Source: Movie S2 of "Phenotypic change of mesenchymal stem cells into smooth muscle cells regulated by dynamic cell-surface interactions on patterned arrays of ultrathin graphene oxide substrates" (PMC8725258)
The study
The authors coat amine-modified (APTES) glass with an ultrathin film, about 10 nm thick, of reduced graphene oxide (rGO). They use photolithography and oxygen plasma to remove the film in lines, leaving alternating stripes of rGO and exposed glass. They culture human tonsil-derived mesenchymal stem cells (MSCs) on these substrates and test how the pattern affects the cells.

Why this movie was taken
It is a live recording of seeded MSCs on the striped substrate. It is transmitted-light imaging in grey, with no fluorescent marker mentioned. The vertical lighter and darker bands are the stripes; the frames do not label which is rGO, but the paper reports that rGO film on glass transmits less light than the plasma-opened pattern. Stripe spacing is probably 40 µm, but the caption does not say so and another recording used 100 µm. No clock or scale bar is visible in the frames provided; the frame interval is unknown. The text at the bottom is a university watermark.

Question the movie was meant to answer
How do single MSCs move and change shape over time on a surface of alternating rGO and glass stripes?

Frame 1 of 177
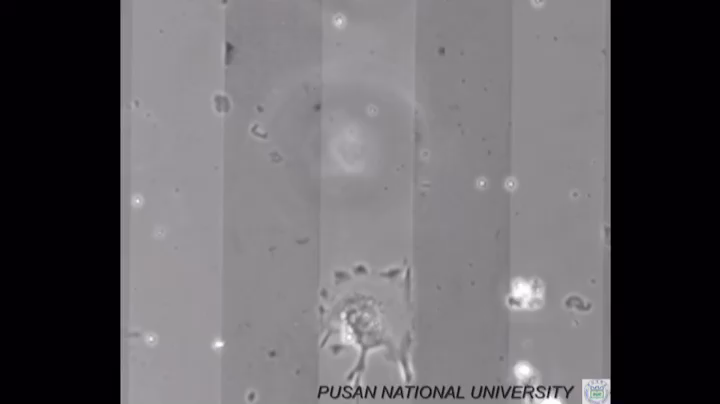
A human tonsil-derived mesenchymal stem cell grips its substrate through integrins, which bind matrix proteins adsorbed from medium or secreted by the cell and couple them to actin. In such cells generally, actin polymerisation pushes a thin lamella outward, new adhesions hold it, and myosin II pulls the body forward and frees the rear. Here the surface alternates between rGO film and plasma-exposed glass, which may differ in wettability and protein adsorption and so in the adhesion they support. The experiment asks whether a single cell senses that difference and lets it steer shape and movement.

The cell is already attached and spread, confined almost entirely to one lighter stripe, probably glass because rGO transmits less light. Its broad, thin lamella fans out from a thick, granular central region that probably holds the nucleus and crowded organelles. Dense patches punctuate the fan's arc, probably ruffles or thickened anchorage points, while its flank runs straight along the stripe border, suggesting that the cell stops at or anchors to that boundary. Narrow processes at the opposite end resemble retraction tails, hinting at polarity along the stripe, but one frame cannot establish direction. The bright, rounded bodies elsewhere are probably poorly attached or dying cells and debris.

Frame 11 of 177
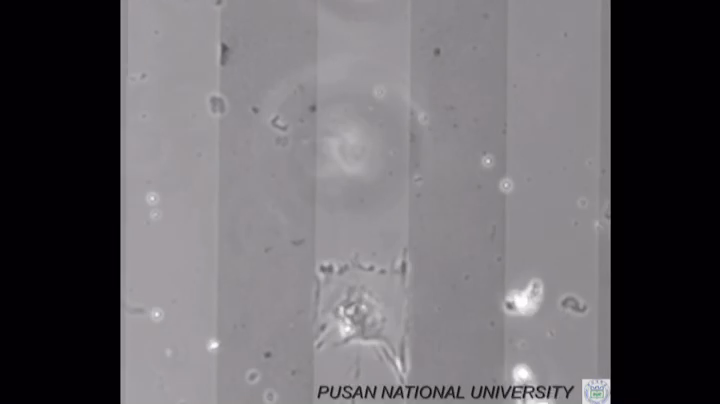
The cell is fitting its edges to the stripe and has begun to move along it. At its rear, the thick central process has thinned to a faint strand, while the process at one border persists. Probably, myosin II contraction has freed or thinned the weaker central attachment, and tension between the remaining corner anchors bows the rear margin inward, as edges do between fixed adhesions in other spread cells.

At the opposite end, the arc first gave way to a taut, inward-curving edge on one side and then to a nearly straight beaded front spanning the stripe. The dense patches rearranged along it, which favours ruffles over fixed anchorage points. Both front corners have filled forward along the borders, giving the cell a boxy outline, while the middle of the front advances less. Against fixed specks, the granular body follows by about a tenth of a stripe width, so the cell is already polarised toward this edge. The boxy outline fits a boundary limiting lamella spread, although the frames cannot distinguish poor adhesion beyond it from preferential anchoring at the edge.

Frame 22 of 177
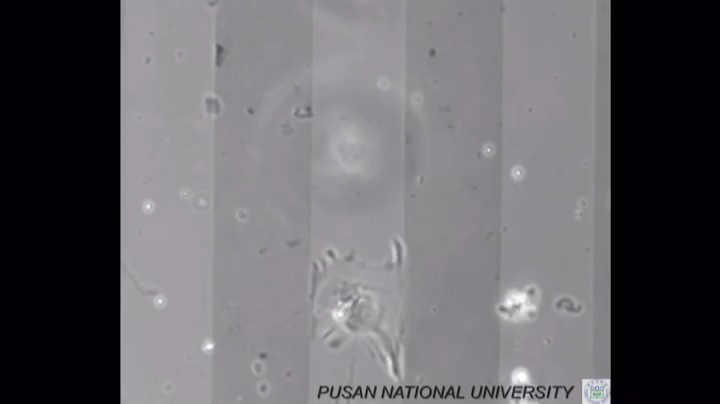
The cell is moving along the stripe, pushing forward at its front corners while letting go of one rear corner, which gives a hint of polarity. At the front, the beaded edge has broken up. A thick ridge has extended along one border and shorter ruffles have moved forward near the other, while the edge between them lags and bows inward. Actin-driven protrusion is probably winning where the borders offer stable anchorage, with tension holding back the span between. This fits preferential anchoring at the edge, but does not rule out poor adhesion beyond it.

At the rear, one corner has drawn inward from its border and left short, dark remnants of its processes. The opposite tail keeps its tip in place and its strands have gathered into a thicker cable, as expected if it now carries more of the contractile load. A rounded outline beside the granules is probably the nucleus. The granular body has advanced by another tenth of a stripe width against fixed specks, so the remodelling accompanies slow travel while the held tail stretches behind.

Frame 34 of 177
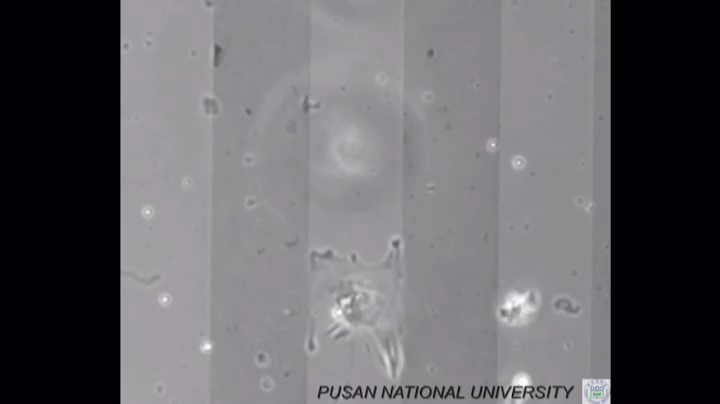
The cell is still stretched between its corners rather than moving forward, and the rear corner that seemed to be letting go is occupied again. A narrow process ending in a dense bulb now runs back along that border, so the earlier hint of polarity is weaker. It could be a new protrusion or the old flank pulled into a strand.

At the front, the thick ridge has condensed into a compact knob on a slender stalk, without reaching farther. The scattered ruffles at the other corner have merged into a dense bar meeting its border, and the free edge between hangs in smooth, inward arcs. This is what contractile tension between fixed points would produce, supporting corner anchorage, though adhesions are not visible here. The opposite rear tail holds its tip, but its cable has splayed into separate strands.

These changes arrive in one step and then hold, probably reflecting repeated video frames, so their order is unresolved. The granular body has barely moved.

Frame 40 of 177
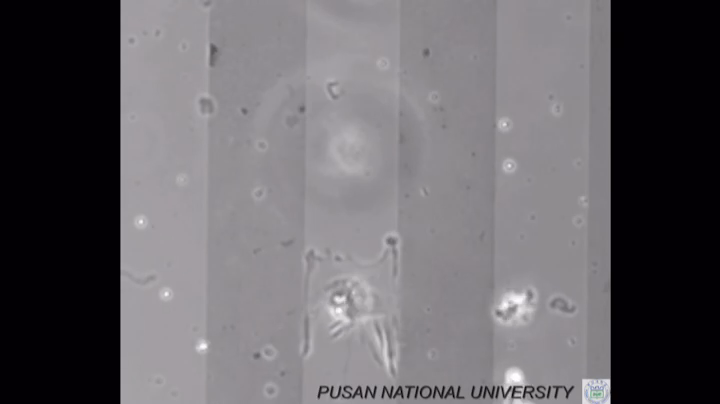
The cell is tightening between its corner holds and has almost paused along the stripe. The flank on the side of the rear process has drawn into a nearly continuous, straight strand along the border, from front corner to rear tip, and the dense bulb at that tip has slimmed. This favours the earlier alternative that the process is flank pulled into a strand, although a protrusion that later straightened remains possible. Actin bundles loaded by myosin II probably reinforce such edges, but no marker shows them here.

The dense bar at that front corner has thinned into small beads, probably as ruffles subsided, while the opposite knob has enlarged on a thicker stalk without advancing. The granular body looks more compact, and a sharp transverse ridge now marks its rear above the splayed tail strands, consistent with cytoplasm gathering centrally under tension. Both rear tips hold, so neither end is clearly winning in this step. The change again arrives in one step.

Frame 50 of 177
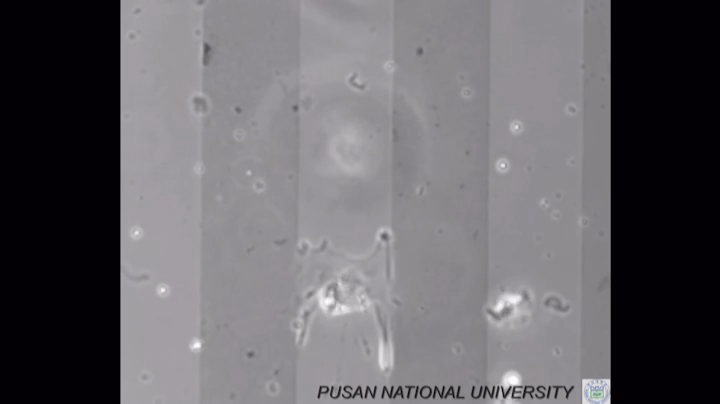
The cell is now pulling in its rear, reviving the hint of polarity along the stripe. In two steps, the rear margin drew up into a smooth, bright arch against the granular body, while the small strands behind it disappeared or were left as faint remnants. Both tails now look like legs hanging from that arch. The tail on the former flank-strand side has shortened, and the splayed strands on the other side have merged into one thick process that has withdrawn less. This is probably myosin II contraction pulling against unequal rear adhesions; the brighter rim fits cytoplasm thickening as the edge retracts.

The straight flank strand has dissolved, so it was not a lasting reinforced cable; tension may have shifted to the oblique tail. The front corner on that side carries curled ruffles slightly farther forward, while the opposite knob has barely advanced. Against fixed specks, the body gains up to a tenth of a stripe width, so rear retraction is again accompanied by slow travel, still within the stripe.

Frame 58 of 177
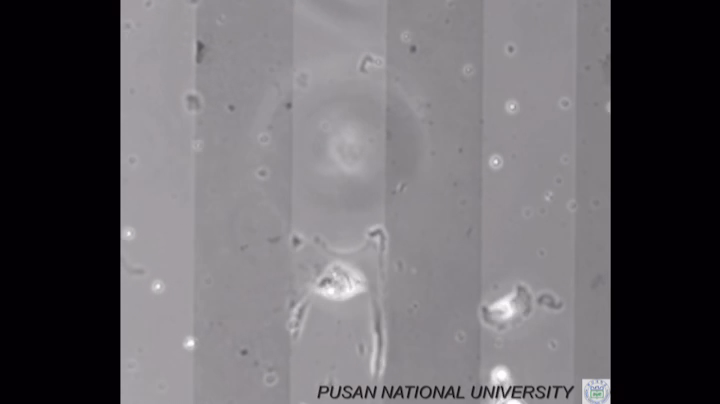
The cell keeps moving its body forward along the stripe, though its front corners advance only slightly. Measured against fixed specks, the granular body has shifted toward the front edge by about a tenth of a stripe width and drawn up into a compact, bright lens. It is probably thickening as myosin II pulls cytoplasm in from the rear.

The two rear tails behave differently. The thinner one shortens slightly. The knob-side tail instead reaches farther back and joins the knob's stalk in a nearly continuous strand along the border. Retraction alone cannot explain a lengthening tip, so that end may be protruding, which argues against fully settled polarity. At the front, the knob has unfolded into a hooked ruffle pointing inward across the stripe, and the other corner's ruffles have condensed to a point.

The bright body in the neighbouring lighter stripe is beginning to flatten: a thin, dark-edged lamella spreads to one side of its shrinking bright centre. It is therefore probably a living cell in early spreading rather than debris.

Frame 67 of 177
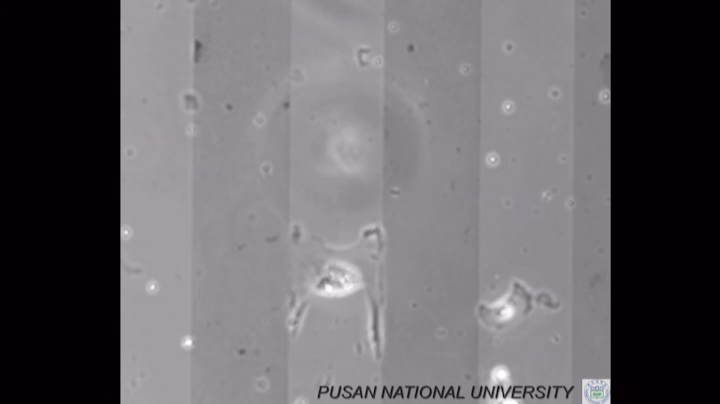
The cell is taking its rear extension back, which strengthens polarity toward the front. In one step, the knob-side tail loses a good part of its length. Its tip tapers to a point and its shaft swings inward to run straight to the granular body, leaving a faint strand along the border. The extension noted earlier therefore did not persist. The rear adhesion probably failed or slid under myosin II tension, and the straight, tapered tail suggests it still bears load. The thinner tail smooths and withdraws only slightly.

At the front, the corner opposite the knob creeps forward and its dense point stretches along the border, so protrusion there follows the stripe. The knob's hook broadens without much advance. The body rounds into a smoother oval but hardly moves relative to fixed specks, so this tail retraction has not carried it forward in this step; both front corners remain at the borders.

The neighbouring cell bends into a crescent as its dark-edged lamella keeps widening, until its margin reaches a small curled particle that has lain still beside it.

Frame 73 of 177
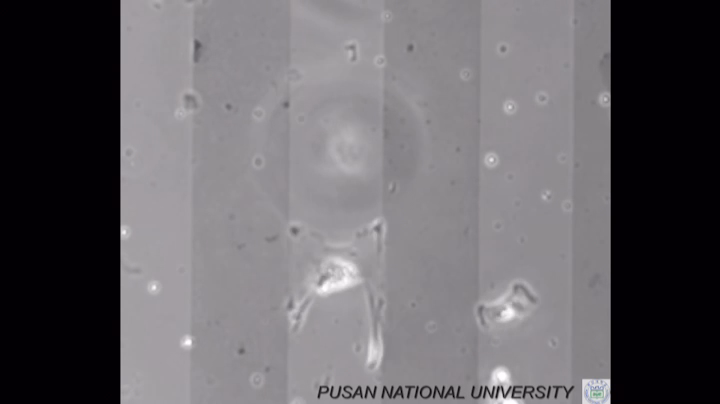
The cell is protruding at both ends again, so the polarity I read from the tail's withdrawal looks overstated. In one step, the knob-side tail regains most of the length it had lost, and its tapered tip becomes a broad, bright, blunt foot. Passive retraction would not lengthen it, so actin-driven protrusion has probably restarted there, with cytoplasm thickening the end. Both tails also carry short side branches touching their borders, consistent with repeated probing for anchorage along the stripe edge.

At the front, the knob's hook opens into a pointed corner that advances modestly along its border, while a beaded arm, probably small ruffles, runs inward along the front margin. The opposite corner condenses to a compact spot. The body is pulled into a wedge and edges forward only slightly, as expected when opposing ends share the load.

The curled particle beside the neighbouring cell is gone just after the cell's margin reached it. The particle never moved with the cell, so it was probably debris, pulled loose by the cell or simply washed away. The neighbour itself now ends in two dark-edged lobes within its own stripe.

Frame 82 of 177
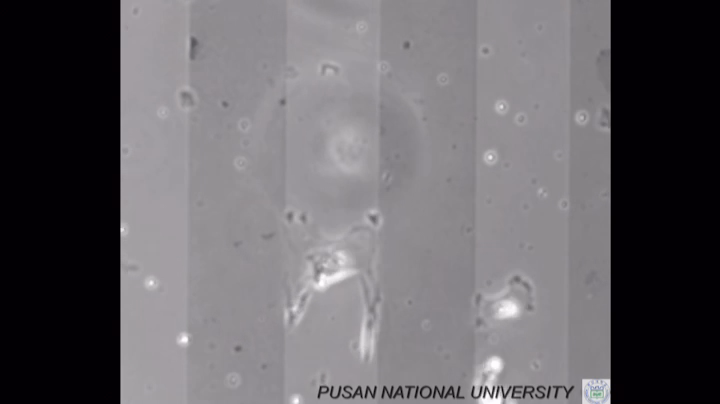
The cell is tilting back toward its front: both front corners advance along their borders while the rear foot I read as restarted protrusion draws back, so that extension was short-lived. The corner opposite the knob first loses its dense spot, then re-forms as two spots clearly farther ahead, probably as old ruffles subside and a new protrusion rises beyond them. The knob corner advances less, swinging into an oblique bar before condensing at the border, with thin curved margins left behind.

At the rear, the knob-side foot forks into two bright prongs as it shortens, suggesting that it splits between anchorage points, while the other tail holds its length. The rear margin tightens into a bright band, consistent with contractile tension, yet the body gains little ground.

The neighbouring cell is flattening further. Its thin, dark-edged lamella now extends on both sides of the compact bright body, ending at its own stripe border on one side and reaching toward the middle of the stripe on the other.

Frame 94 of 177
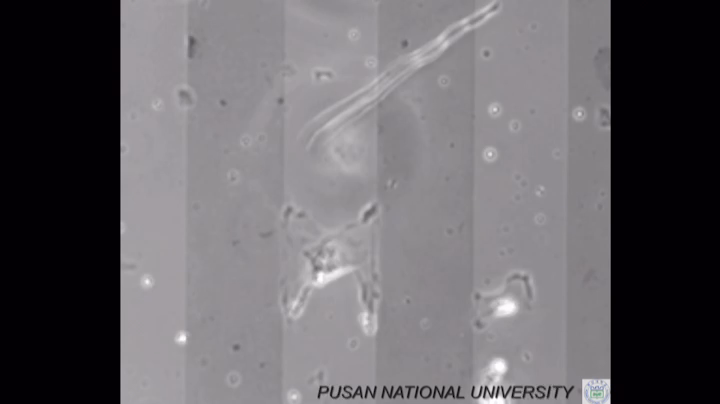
The cell is shortening from its rear while its front creeps forward along both borders, so polarity again favours the front. Measured against fixed specks, the knob-side tail withdraws most, by about a quarter of a stripe width: its two prongs collapse into one bright, rounded end, as expected when anchorage fails and cytoplasm recoils. The other tail also shortens and becomes blunter. Both front corners advance slightly. The knob corner stretches into an oblique bar, and a beaded margin runs from it back toward the body in a shallow V, probably a tensed edge between anchored corners. A straight strand follows the knob-side border again. The granular body hardly advances in this step, though it has gained about half a stripe width since the start, so the rear is catching up with a body that moved earlier.

The neighbouring cell keeps its points at one border and shows a thinner, more continuous arched margin, so it remains partly spread.

The long fibre crossing several stripes appears abruptly and out of focus, and touches neither cell; it is probably debris drifting above the surface, not a cell process ignoring the pattern.

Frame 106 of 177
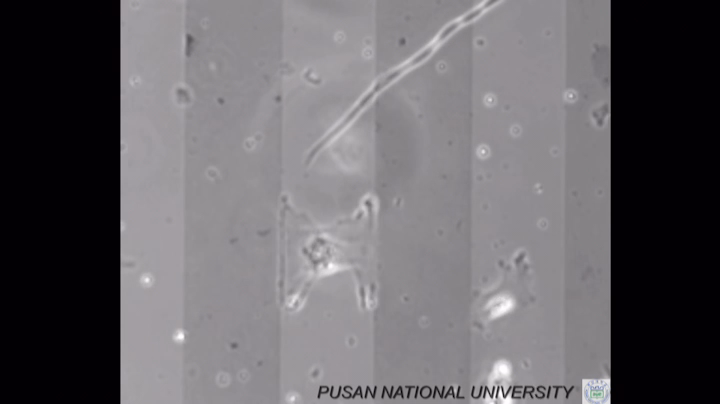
The cell is now taking up its rear, and its body follows by a small step along the stripe. Measured against fixed specks, both front corners and the granular body advance modestly. The rear tails first thin to points, the one opposite the knob reaching slightly farther back. Both then recoil, the knob-side tail most, ending in two short prongs. Thinning under myosin II tension followed by adhesion failure or sliding would explain this sequence. With both tails pulled in, the cell is about as short as at the start.

The straight flank strand switches sides: it is crisp along the knob-side border, then fades there as a continuous one forms along the opposite border. These edges are therefore short-lived, and tension is probably being redistributed between corner anchors. At the knob corner, a beaded ruffle arm spreads inward, then shrinks back into a hook.

The neighbour's arched margin breaks into clumps and its body elongates, so its spreading is unstable. The long fibre comes into focus and then stays in place, so it may have settled.

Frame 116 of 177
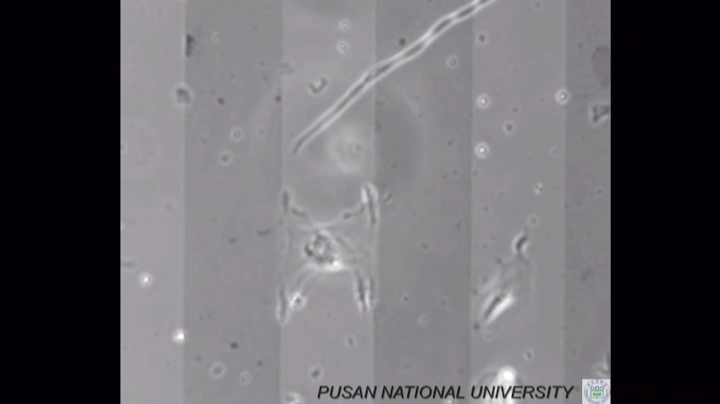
The cell is stretching along both borders at once, so the rear uptake I described has not lasted. Against fixed specks, both front corners advance, the knob corner most, and its hook straightens into a bar lying along the border. At the rear, the tail opposite the knob reaches clearly farther back in two steps, and the knob-side tail ends as paired prongs. Passive recoil cannot lengthen a tail, so actin-driven protrusion has probably resumed there, aligned with the stripe edge.

The continuous flank strand switches to the knob side, then breaks up, leaving four corner bars. Beaded front arms and the arched rear margin converge on the granular body in an X, as expected if myosin II tension draws in free edges between corner anchors. The body advances only slightly, consistent with opposing pulls nearly balancing.

The neighbour's body narrows into an oblique spindle and a dark-tipped process extends frontward, still within its stripe. The long fibre has shifted again, so it had not settled.

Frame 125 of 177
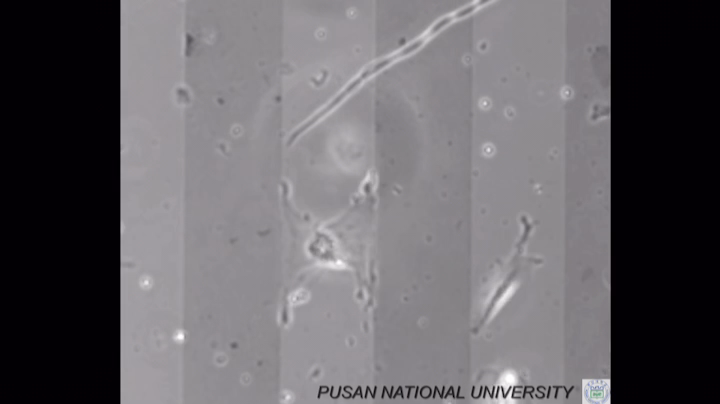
The cell keeps lengthening along both borders while its body barely moves, so the opposing pulls nearly balance. Against fixed specks, both front corners advance again. The knob corner first swells into a bright, looped cap, probably a folded ruffle, then narrows to a point farther along its border with beads left behind it. Protrusion and ruffle subsidence there seem to alternate. Its front arm pulls into a straight strand before beading again near the corner, as a tensed edge might when its anchor moves. At the rear, the tail opposite the knob reaches slightly farther back as a strand along the border. The rounded, bright end beside it stays put as a two-lobed body, perhaps a swollen remnant of the old tail or a trapped particle. The knob-side prongs lean onto the border and thin into beads, suggesting weakening or rearranging attachments.

The neighbour changes more: it becomes a slender spindle, its rear tip reaching one border while its front process lengthens and sprouts a side branch that falls short of the other. It remains within its stripe but oblique to it, so confinement alone need not align a cell or make it boxy.

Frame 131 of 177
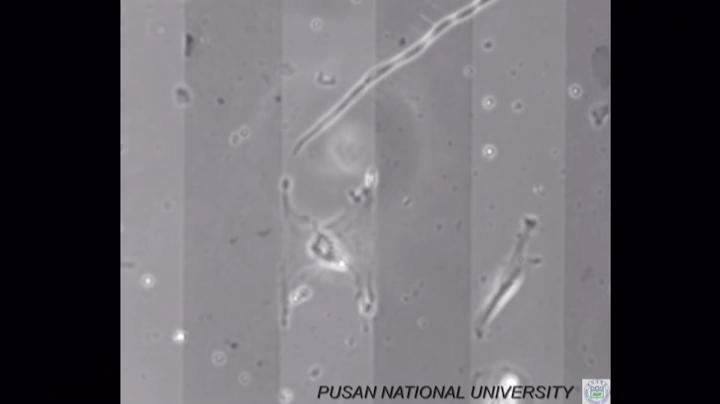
The cell is redistributing material among its four corner holds, with little net travel. At the knob corner, the point swells again into a compact bright cap just ahead of its old position, while dense beads gather inward behind it. This supports the alternation of ruffling and subsidence I proposed. The other front corner condenses to a dark tip on a straighter stalk along its border.

At the rear, the knob-side prongs merge at their ends into a rounded, looped foot without withdrawing, so the beading I read as possible weakening was more probably rearrangement. The opposite tail's thick end thins into a beaded strand along the border, its tip nearly fixed, as if cytoplasm drained from it while attachment held. The granular body sharpens into an oblique diamond but stays in place, probably from shifting tension between corners.

The neighbour's forked front becomes a blunt, dark foot, probably renewed protrusion or bundled ruffles, while its rear tip slips slightly off its border, hinting at a weaker hold there. Both cells remain within their stripes.

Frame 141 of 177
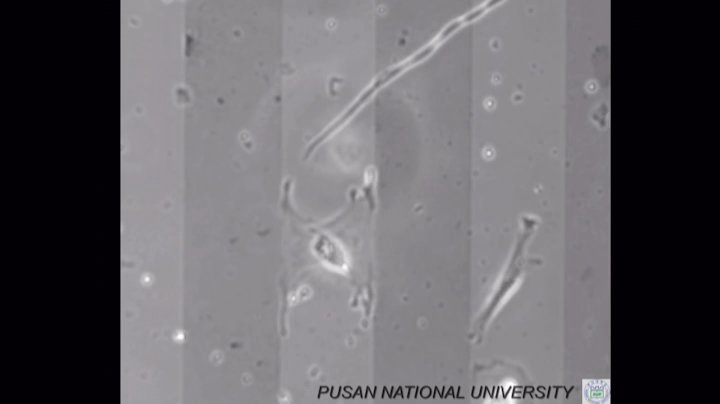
The cell is holding its stretched, four-cornered shape along the stripe, while the load on its edges is probably being redistributed. At the front, the beads behind the knob corner resolve into a compact spot and a short bar along the border. The arms from both front corners sharpen into one smooth inward curve above the body, as expected of a free edge under myosin II tension. The bright cap and opposite corner gain very little ground.

At the rear, the tail opposite the knob extends along its border, probably by renewed protrusion. The looped foot breaks into beaded prongs and its link to the body fades, so the merged foot was transient. The body smooths into an oblique lens and shifts slightly toward the knob side, without moving measurably along the stripe: its earlier travel has stopped.

The neighbour's rear tip regains its border as a small fork, so the slip I noted did not persist. Behind it, a bright body shows a thin, dark-edged margin, perhaps another cell flattening.

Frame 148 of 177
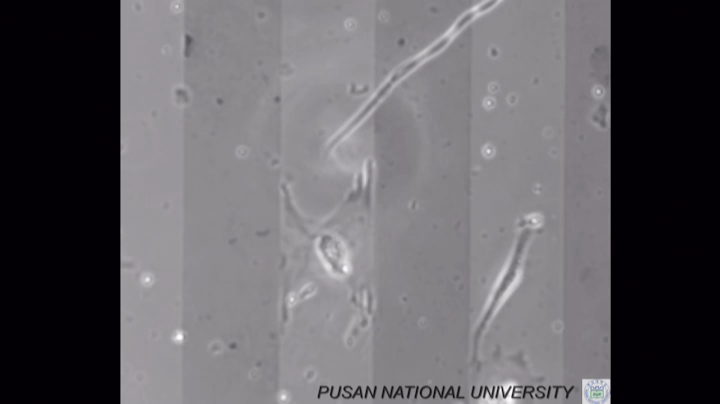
The cell is still pulling against its corner holds without travelling, but the knob corner is now its most active protrusion. There the bright cap first swells and advances along the border, then splits into narrow prongs lying nearly parallel to it. This is probably a folded ruffle collapsing onto separate attachment points. The other front corner thins to a strand and slips slightly rearward. The front arms straighten into a V, consistent with myosin II tension drawing them toward the body, which rounds into an oval but stays in place. Behind it, the tail opposite the knob briefly carries a rounded end, then shortens, so its extension was temporary.

The neighbour extends its rear tip along its border, loses its side branch and turns its front foot into a bright, ruffled end. Alignment now begins at that tip while the rest stays oblique, suggesting local guidance by the edge. The rear tip meets the margin of the possible third cell, which then breaks into clumps; contact may have contributed, but spontaneous retraction is equally possible.

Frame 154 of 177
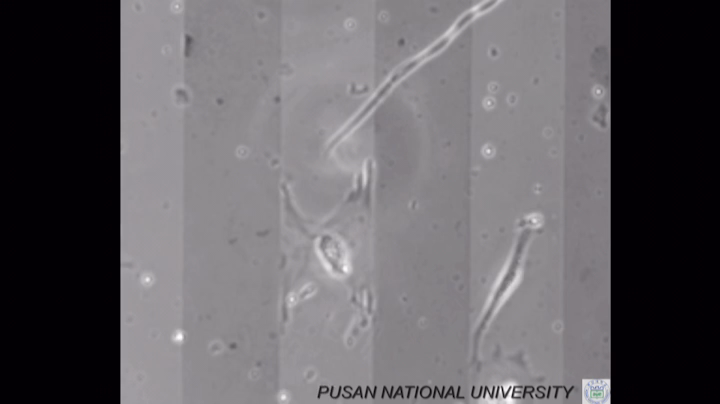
Neither cell visibly changed over this interval. The first cell keeps its narrow prongs at the knob corner, its V of front arms, its oval body and both rear holds, and the neighbour keeps its ruffled front foot and border-aligned rear tip. The clumped margin of the possible third cell beside that tip neither re-spreads nor withdraws further, so what caused its break-up remains open.

This stillness says little about adhesion strength. Earlier changes came in single steps followed by holds, and here even the fine ruffles and the granular texture of the body stay fixed, so this is probably one recorded moment repeated rather than cells at rest.

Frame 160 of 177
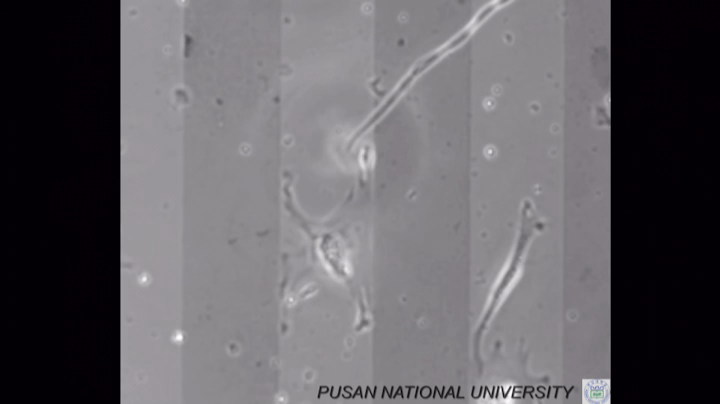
The cell is pushing both front corners ahead while regathering its rear on the knob side, so it stretches further along the stripe without its body travelling. At the knob corner, the parallel prongs close into a compact, bright loop farther along the border, so their split was transient; ruffles there probably keep folding and re-forming as protrusion advances. The debris fibre's end has drifted to just beside this loop, so contact with it could also be shaping the corner. The opposite corner regains the ground it lost and thickens. Between them, the V relaxes into a smooth U, still fitting a tensed free edge.

At the rear, the scattered prongs give way to one thick process, clearly joined to the body and ending in a small forked foot slightly inside the border. Cytoplasm has probably refilled that link, while the opposite tail stays thin and beaded.

The neighbour's ruffled foot becomes a narrow tip reaching frontward, with a dark side knob. The probable third cell re-extends a thin, spiked margin beside the neighbour's rear tip, so any inhibition by contact was not lasting. All of this appears in one step.

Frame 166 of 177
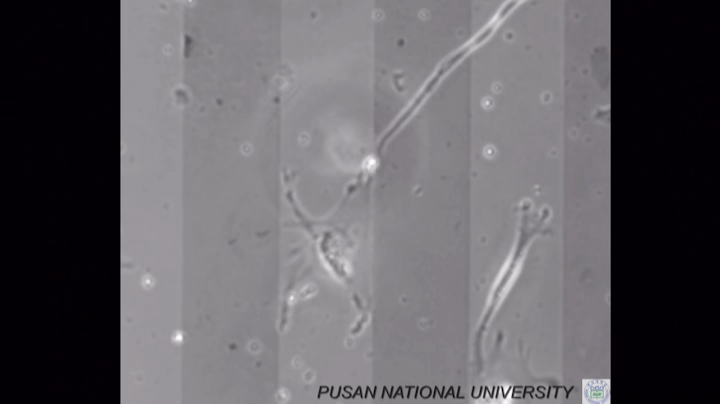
The first cell is shifting material between its corner holds without travelling: in one step its knob corner rounds up and its rear load changes sides again. The bright loop condenses into a compact sphere at the border and gives back a little ground, leaving short prongs and a dense bead on the front arm. This is probably a ruffle folding up. The debris fibre's end swings past this corner in the same step, from inside the stripe to the darker stripe beyond, so it may have dragged or pressed on the ruffle.

At the rear, the thick knob-side process thins into beads and a hooked foot, so its refilling was brief, while the opposite tail consolidates into a thicker process along its border. Fine spikes now fan from the body toward that same border, either probing filopodia or fibres left by a retracting edge.

The neighbour's narrow front tip and side knob open into a webbed fork with two rounded ends and a spike. This is probably new protrusion, still short of the far border.

